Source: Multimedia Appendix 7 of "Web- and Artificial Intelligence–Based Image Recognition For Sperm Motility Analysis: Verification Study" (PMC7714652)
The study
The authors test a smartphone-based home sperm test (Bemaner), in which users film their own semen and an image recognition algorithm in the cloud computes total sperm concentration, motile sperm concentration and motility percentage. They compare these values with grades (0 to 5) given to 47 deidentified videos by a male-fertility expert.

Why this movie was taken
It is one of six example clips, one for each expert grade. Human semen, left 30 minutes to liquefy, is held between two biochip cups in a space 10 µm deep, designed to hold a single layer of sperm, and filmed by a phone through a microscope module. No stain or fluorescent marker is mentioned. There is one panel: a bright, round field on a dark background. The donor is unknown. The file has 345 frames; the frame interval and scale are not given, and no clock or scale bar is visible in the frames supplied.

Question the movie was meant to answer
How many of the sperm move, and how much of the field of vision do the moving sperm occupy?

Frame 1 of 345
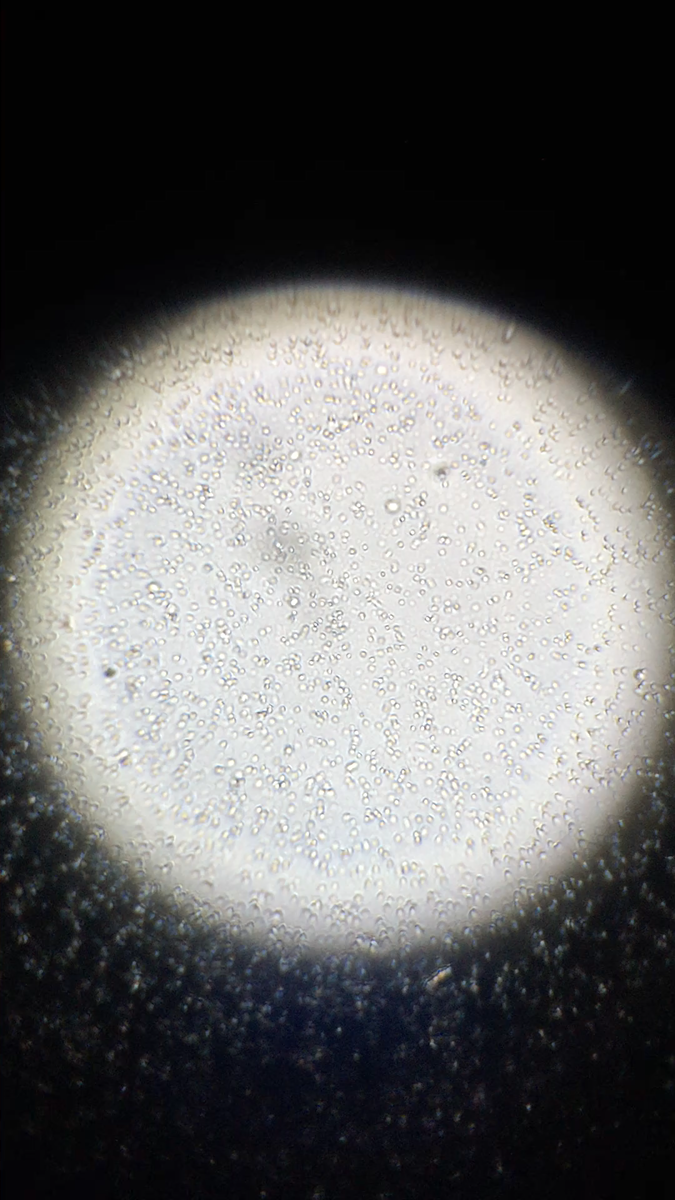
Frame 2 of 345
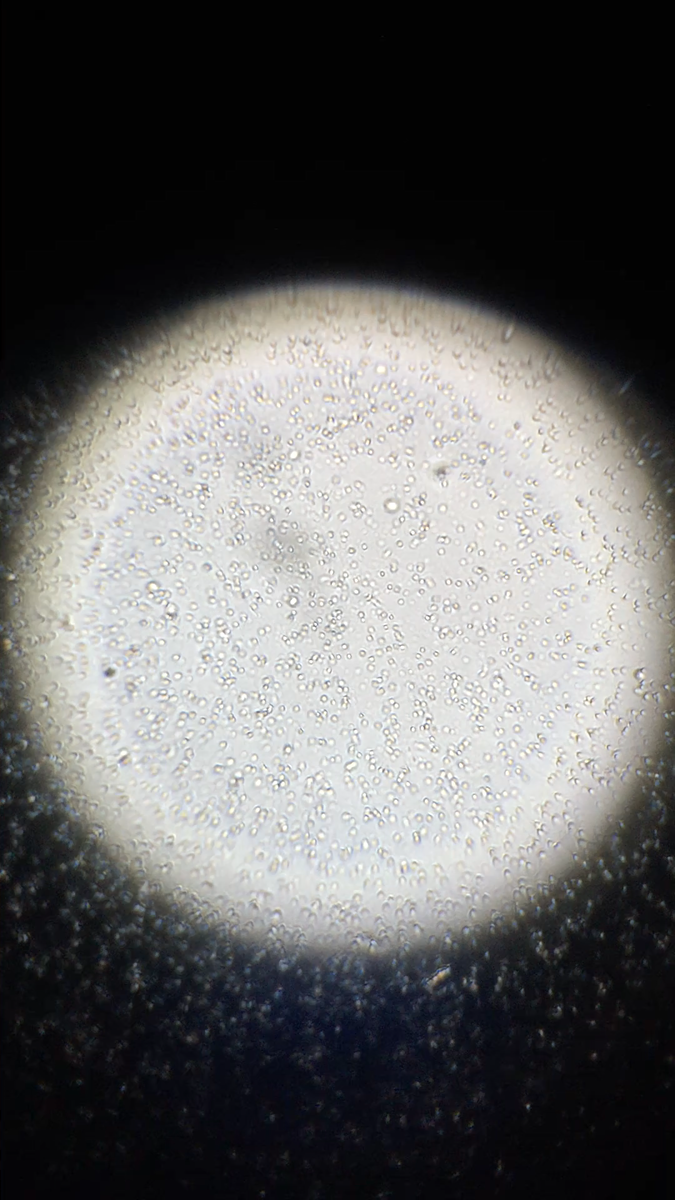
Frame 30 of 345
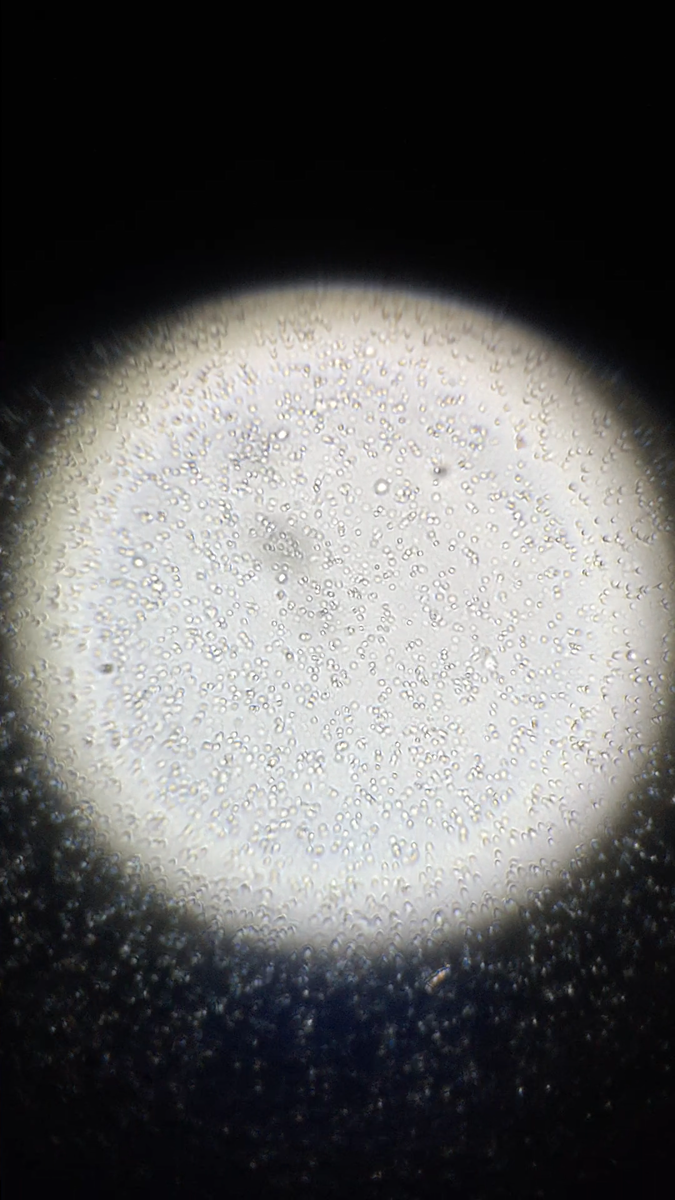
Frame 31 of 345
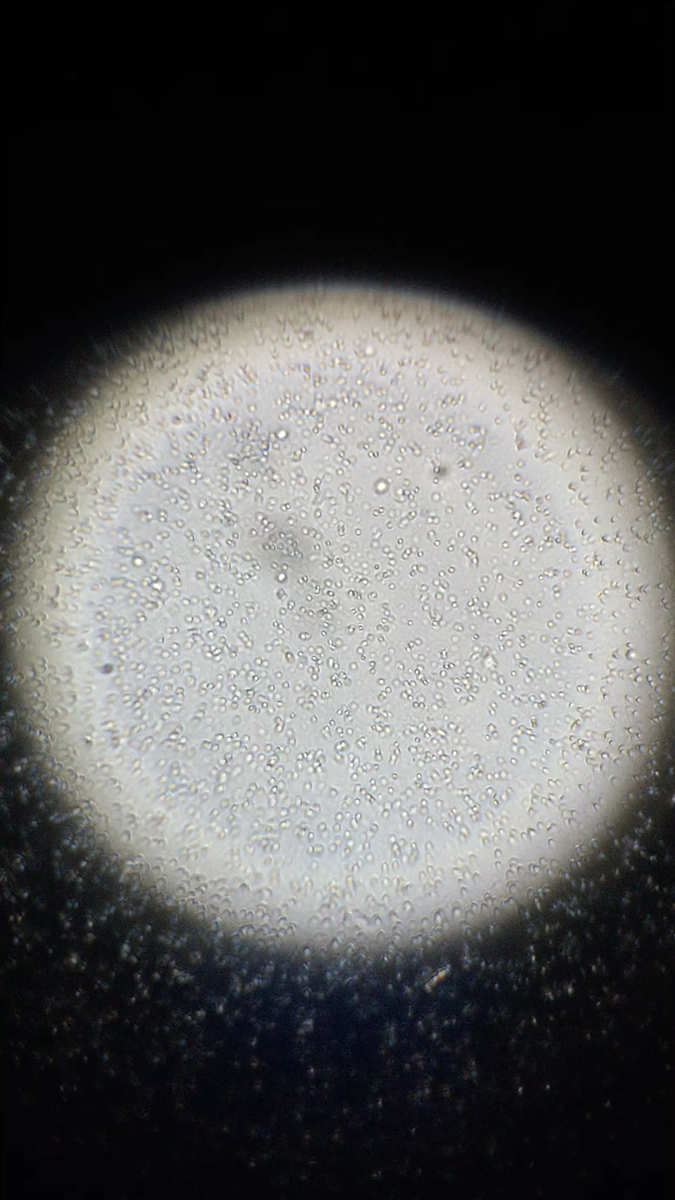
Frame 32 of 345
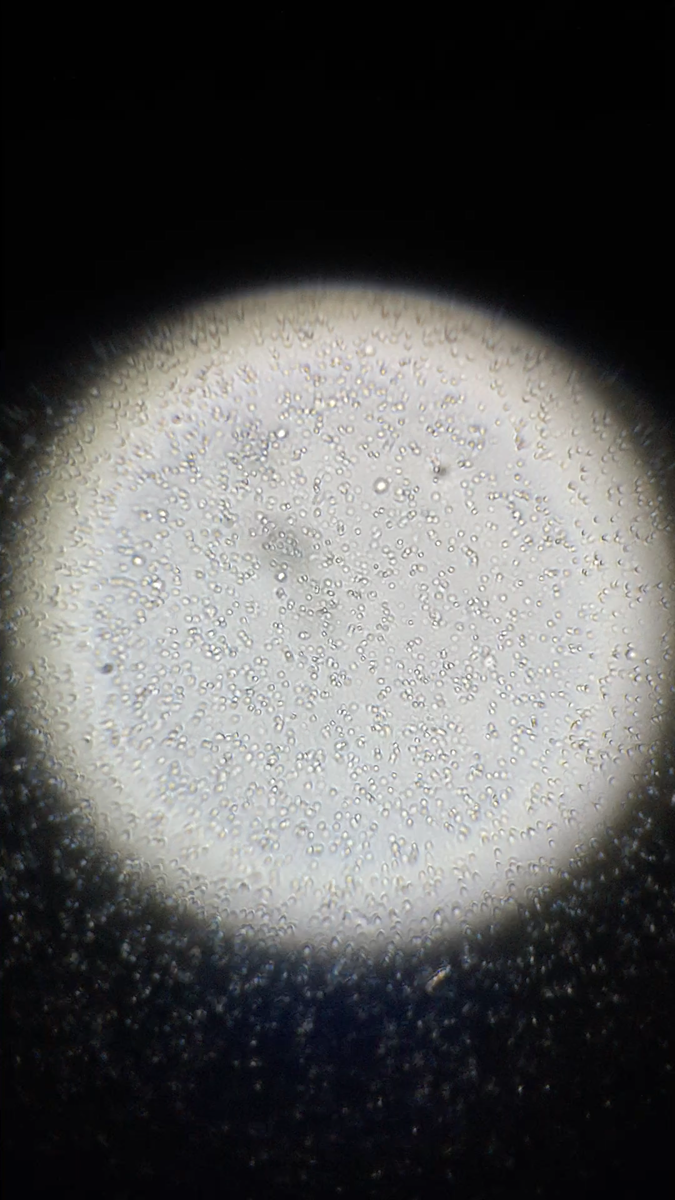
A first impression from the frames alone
Independently moving sperm mostly head upstream in a slow, weakening residual current. Seen (frame-by-frame notes): some heads make net headway against the drift that carries their neighbours, and about eight in ten of the clearly independent heads point within 45 degrees of upstream. Known: human sperm near a surface turn upstream in shear (PMC4031982). Inference: passive rheotaxis may be operating in crowded, undiluted semen in a home-test chamber, driven only by leftover loading flow. A strong caveat is tracking bias. A downstream swimmer adds its own speed to the drift and is easier to lose in the crowd, while near-wall lagging heads mimic weak upstream motion. Only the heads with net headway are immune to the lag artefact.

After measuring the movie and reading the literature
Sperm swim against leftover flow in home test
In four of four clips with enough swimmers from a home semen test, sperm moving by themselves headed more often against their clip's slow leftover drift than across it, though nobody stopped or reversed the flow to show that it was the cause.

What is missing comes first. Nobody stopped or reversed the flow in these clips, so no measurement here can show that it causes the headings. Two weaker tests came out against a simple cause: heads were not seen turning upstream (52% of 88 tracks moved closer), and the bias does not grow with drift from clip to clip.

The current itself is real. The crowd slides up and left, slowing by about a fifth, over marks that do not move. The first reader's number also reproduces: 80% of 3889 independent-looking segments point within 45 degrees of upstream. But 2436 of them could be passive heads held back near a wall. Outside that zone, 50 to 69% of 536 tracks head upstream, depending on the flow assumed there.

A stricter test asks whether heads making real headway upstream outnumber heads moving as fast to one side. Random headings in a current cannot give that. Counting joined-up cells, 150 go upstream against 89 and 83 to the sides at 0.5 px/frame, and the excess holds at 0.4 and 0.6. It is not met at 0.3, 0.7 or 0.8 (266 against 278 and 279; 44 against 34 and 35, interval including one; 18 against 21 and 28). The current itself works against upstream headway, so those failures do not refute the bias, but the main clip alone is only moderate evidence.

The slower clips are cleaner. In Appendices 6, 5 and 4, with drifts 5 to 25 times slower and in other directions, 52, 41 and 54% of fast tracks head within 45 degrees of their own upstream, against 10, 13 and 15% downstream. Cell counts agree. Artificial heads with random headings were not recovered better upstream in any of the four clips. So the bias appears in 4 of 4 testable clips; Appendices 3 and 2 had too few or no swimmers.

Flow alignment is the best explanation, at about 65%. Faster flow as the cups closed may have set it, since the present drift in Appendix 4 is very weak, and there sample movement is not excluded. Some other cue opposing drift by chance remains possible; Appendix 6 also has unequal sides.

The paper's text and all four figures report neither direction nor drift. Upstream swimming of human sperm is well known: nearest is PMC4804285, with 48.9% of purified sperm aligned under imposed flow; PMC4031982 adds flow reversal. Only the setting is new. Reversing the drift by tilting or pressing the cups would decide it.

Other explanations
1. Alignment left from faster loading flow, not the present drift: fits the lack of dose response and turning; against it, nothing direct. Included in the 65% as flow alignment; perhaps a third of it.
2. Another polarising cue or swimming coherence that opposes drift by chance (gradient, tilt, cell-cell alignment): four clips, upstream bearings down-right, up-right, left, up-left; Appendices 5 and 4 are similar, so fewer than four independent directions. Appendix 6 has unequal sides (15 v 27; 3 v 15 at 0.6), which pure upstream alignment does not predict, though a chiral sideways component is published (PMC4031982). About 20%.
3. Lag plus hidden downstream swimmers: can explain most of the raw 80% (2436 of 3889), not the lab-frame excess at 0.4-0.6. About 7%.
4. Tracking loss: injections show no upstream advantage in any of four clips. About 4%.
5. Camera or sample drift: fixed marks hold in main, 6 and 5; in Appendix 4 the median image moved (3,2) px, which may be settled cells or the sample itself, so 'flow' there is not secure. Image drift would not make heads favour lab upstream. About 4%.

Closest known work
PMC4804285 (opened in passages), nearest: swim-up human sperm in ~90 um/s imposed flow, 48.9% of 440 within 22.5 deg of upstream against 13.1% without flow; passive turning. Same bias; differs in purified cells, imposed flow and a true no-flow control.
PMC4031982 (opened in passages): human and bull sperm swim upstream at walls, shear 0.2-9 per second, with flow reversal. Same behaviour; differs in controlled flow.
PMC8443654 (opened in passages): rheotaxis used to isolate sperm from human semen in a buffer-filled chip. Same behaviour; engineered flow.
PMC6237856, PMC9535079 (not opened; openings only): stallion rheotaxis, bull collective swimming.
Left as new: only the setting, undiluted semen in a thin home-test gap with no imposed flow. Searches found no such report, in titles and abstracts.

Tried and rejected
Raw 80%: mostly segments that lag could produce. Comoving downstream counts: downstream swimmers hide in the passive crowd. Turning test: negative. Time trend: unresolved. Dose response across clips: absent. Appendix 3 as no-flow control: 9 fast tracks, upstream 33% with CI 11-67%. Lab-frame test at 0.3, 0.7 and 0.8 px/frame in the main clip: not exceeded. First other-movie pass counted repeated segments, replaced by track and stitched-cell counts. A check used the first 240 frames of the other clips. Stitching is automatic and may join or split some cells wrongly. No scale or clock in the files.

